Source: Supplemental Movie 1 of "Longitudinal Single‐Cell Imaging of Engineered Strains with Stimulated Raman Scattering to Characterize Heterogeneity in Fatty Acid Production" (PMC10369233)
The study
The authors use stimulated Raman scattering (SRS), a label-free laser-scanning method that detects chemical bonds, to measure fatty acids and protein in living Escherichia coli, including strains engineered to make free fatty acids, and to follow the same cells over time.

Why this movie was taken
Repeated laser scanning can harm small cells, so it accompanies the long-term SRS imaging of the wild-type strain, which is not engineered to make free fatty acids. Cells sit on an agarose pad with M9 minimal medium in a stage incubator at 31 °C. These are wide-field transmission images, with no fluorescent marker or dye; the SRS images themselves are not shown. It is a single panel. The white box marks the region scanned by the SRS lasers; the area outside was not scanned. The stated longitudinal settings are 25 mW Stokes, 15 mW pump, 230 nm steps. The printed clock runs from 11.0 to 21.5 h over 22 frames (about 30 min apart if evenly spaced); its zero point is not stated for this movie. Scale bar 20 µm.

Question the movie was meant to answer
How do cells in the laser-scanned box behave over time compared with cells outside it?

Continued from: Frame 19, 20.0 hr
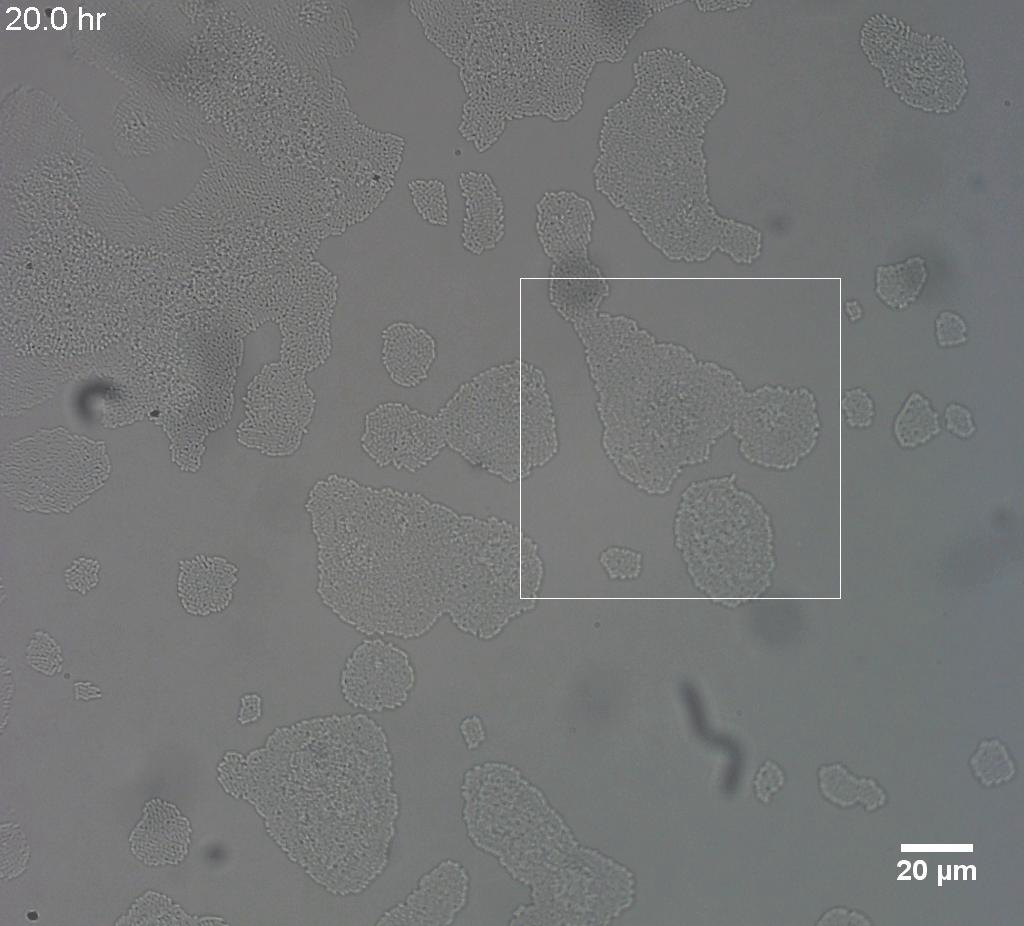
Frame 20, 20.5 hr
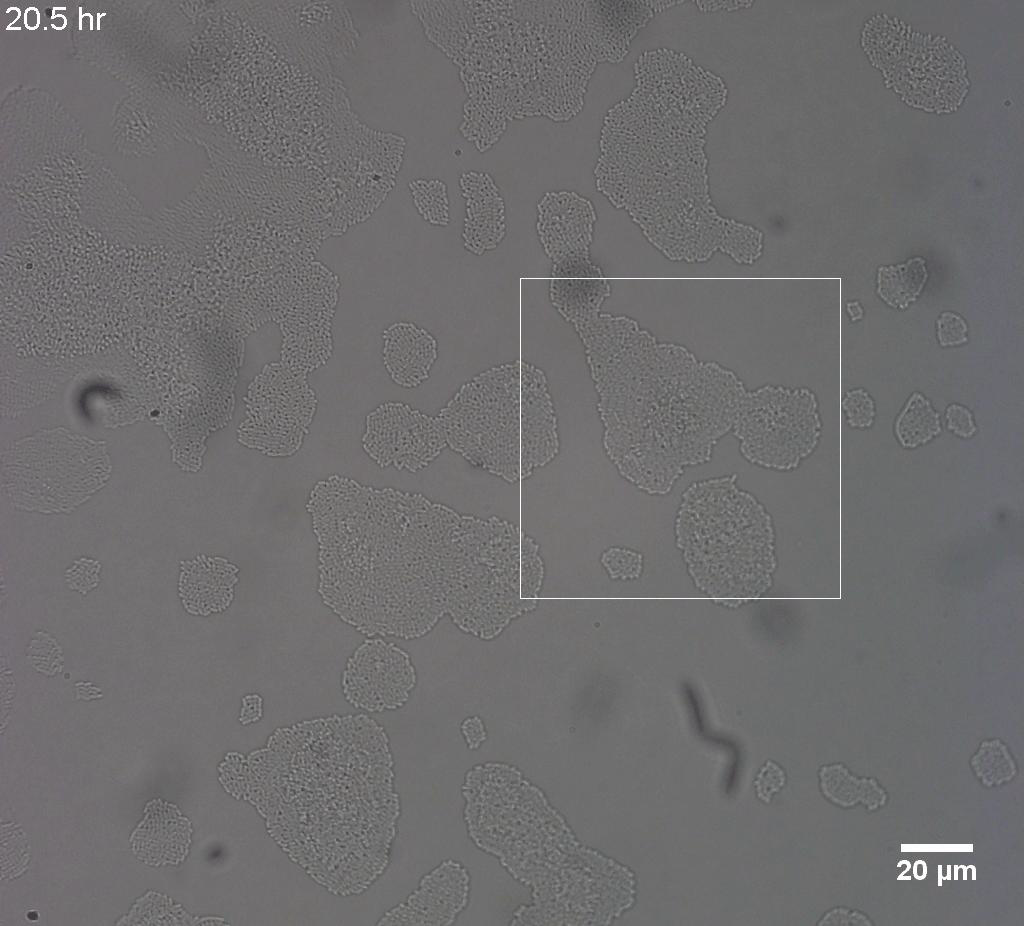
The cells stay in near-arrest on both sides of the box boundary, with no visible advance in this half hour. The oval, round and small boxed colonies keep their outlines, as do the isolated unscanned ones, and the gap between the central and oval boxed colonies remains open. Even a rod projecting from the oval colony's upper edge, where it has free space ahead, shows no clear elongation. Crowding alone therefore cannot explain the stop, which fits a shared nutrient or oxygen limit, although half an hour is short for cells this slow.

The scanned cells keep intact colony edges, without obvious lysis or filaments, so they tolerate the exposure at this resolution; arrested cells could still hide subtler damage. Far from the laser, base-layer cells blur again while the broad upper-layer islands sharpen in the same places. That reversal is focus, not new stacking or cell loss.

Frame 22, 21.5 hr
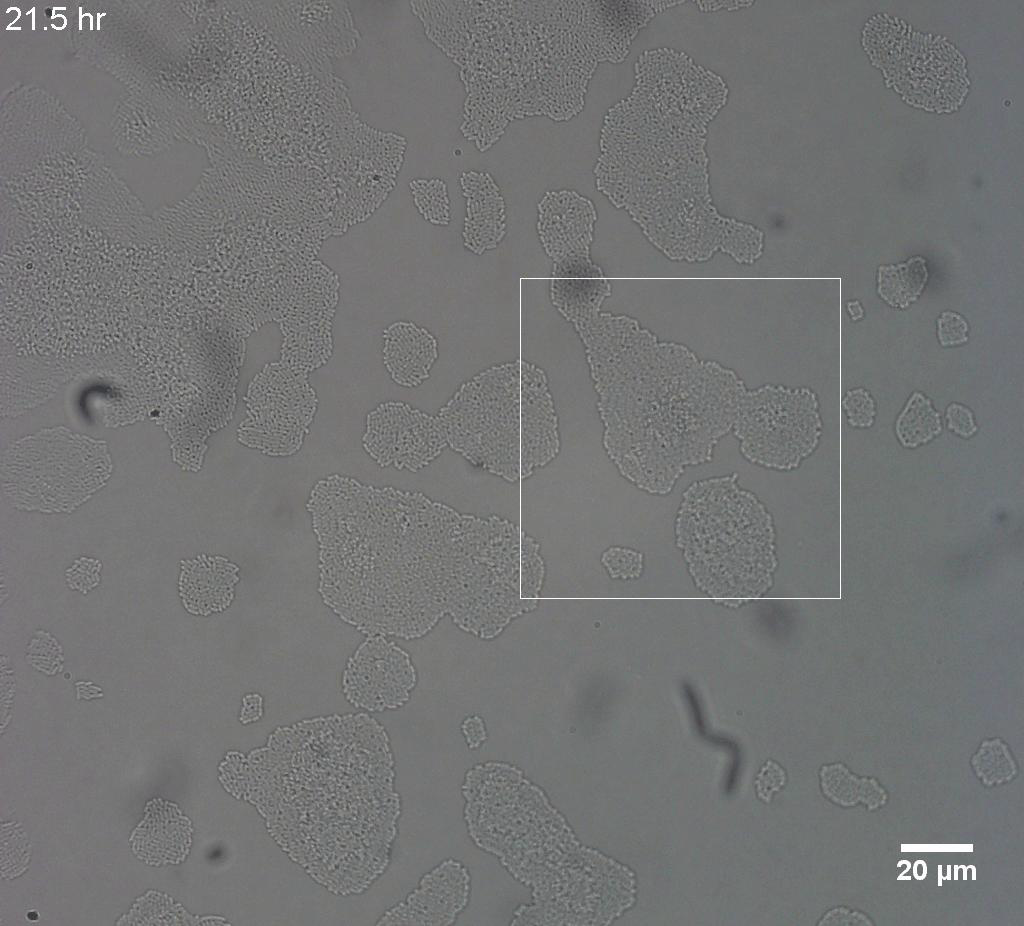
The cells remain close to growth arrest on both sides of the box boundary. Over this last hour the round, oval and small boxed colonies and the isolated unscanned ones gain at most a fraction of a rod's width, the gap between the central and oval boxed colonies stays open, and the rod projecting from the oval colony does not visibly lengthen. Growth has not ceased completely, however: outside, the large formerly notched colony creeps across the last micrometre or so and touches its round neighbour below. Tiny unscanned colonies with free space around them stay nearly the same size, so the limit probably acts across the whole pad: nutrients or oxygen running out, or perhaps drying that raises osmolarity.

The base layer far from the laser sharpens again through focus, and its rods look intact. Scanned cells likewise end without obvious filaments or lysis. Across the movie, they spread, stacked and slowed much as unscanned cells did, so these SRS settings caused no growth defect large enough to see in the few boxed colonies. Subtler metabolic or membrane damage remains untested by transmission images.

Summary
Wild-type *E. coli* grow as microcolonies: rods elongate by adding wall and membrane, divide, and push neighbours outward between agarose and glass. From 11.0 to about 15 h, colonies widen, round off and merge on both sides of the scan-box boundary. The boxed round colony gains about a third in width, much like unscanned colonies of similar size (about 35 to 40%). Growth is slow even then and keeps slowing: area rises by roughly 15 to 28% per hour in the first 1.5 h but by only about 3% per hour or less after 18.5 h. This probably reflects minimal medium at 31 °C and approaching limitation.

Crowded cells also appear to move upward. Grainy islands in the far unscanned patches broaden by 16.5 h, and similar mottling occurs in the oval, central and round boxed colonies. Small clusters fade and return at fixed sites as focus changes, consistent with a second layer. From about 15 to 17.5 h, cells mainly fill clefts and join colonies. By 18.5 h lateral growth has nearly stalled, and from 20.0 to 21.5 h it is close to arrest everywhere, although a large unscanned colony still creeps into contact with its neighbour. A shared limit, probably nutrients or oxygen, fits better than local laser injury; stationary-phase entry is inferred.

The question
Scanned cells behaved much like unscanned cells: they kept growing, merged, apparently stacked and slowed together, without obvious filaments or lysis. The frames at 11.0, 15.0 and 16.5 h are the strongest evidence, because cells are still growing; 20.0 and 21.5 h show shared near-arrest and intact colonies. From first to last frame, the boxed round colony widens about 1.6-fold, against 1.5 to 1.7 for unscanned colonies nearest it in size. The small boxed colony widens about 1.8-fold, against roughly 1.7 to 2.0 for most small unscanned ones.

The movie answers clearly for gross growth arrest or widespread lysis, but only partly for harm in general. It contains few isolated boxed colonies, shows neither early growth nor scan timing, and cannot reveal small rate differences, metabolic stress or subtle membrane damage.

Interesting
Tiny and large colonies slow together. After 18.5 h, few-celled unscanned colonies with free space barely enlarge, while merged colonies only creep. This suggests a pad-wide limit, not crowding. Confidence is fairly high for the shared slowdown, low for its cause. Fresh medium, added carbon, oxygen or osmolarity control in a perfused chamber would separate the options.

Stacking does not seem to follow colony size alone. The boxed oval colony becomes mottled while a larger, mostly unscanned colony is still mainly flat, but another unscanned colony of moderate size is mottled too. Merger history might matter: in other *E. coli* colonies under agarose, the second layer often starts where colonies collide, and pad stiffness changes the colony size at which it begins (PMC4208374). Confidence is moderate; confocal stacks on pads of known stiffness, with box positions swapped, would test this and a laser contribution.

Cells may become shorter. Distinct rods at 11.0 h give way to finer, more granular packing by 20.0 h, perhaps through division outpacing elongation as growth slows. Confidence is low because focus and stacking alter apparent size, and in shaken M9-glucose cultures at 37 °C *E. coli* kept a nearly constant volume along the growth curve (PMC13018629). Membrane-labelled cells could be segmented in single-layer colonies, alongside a stationary-phase reporter.

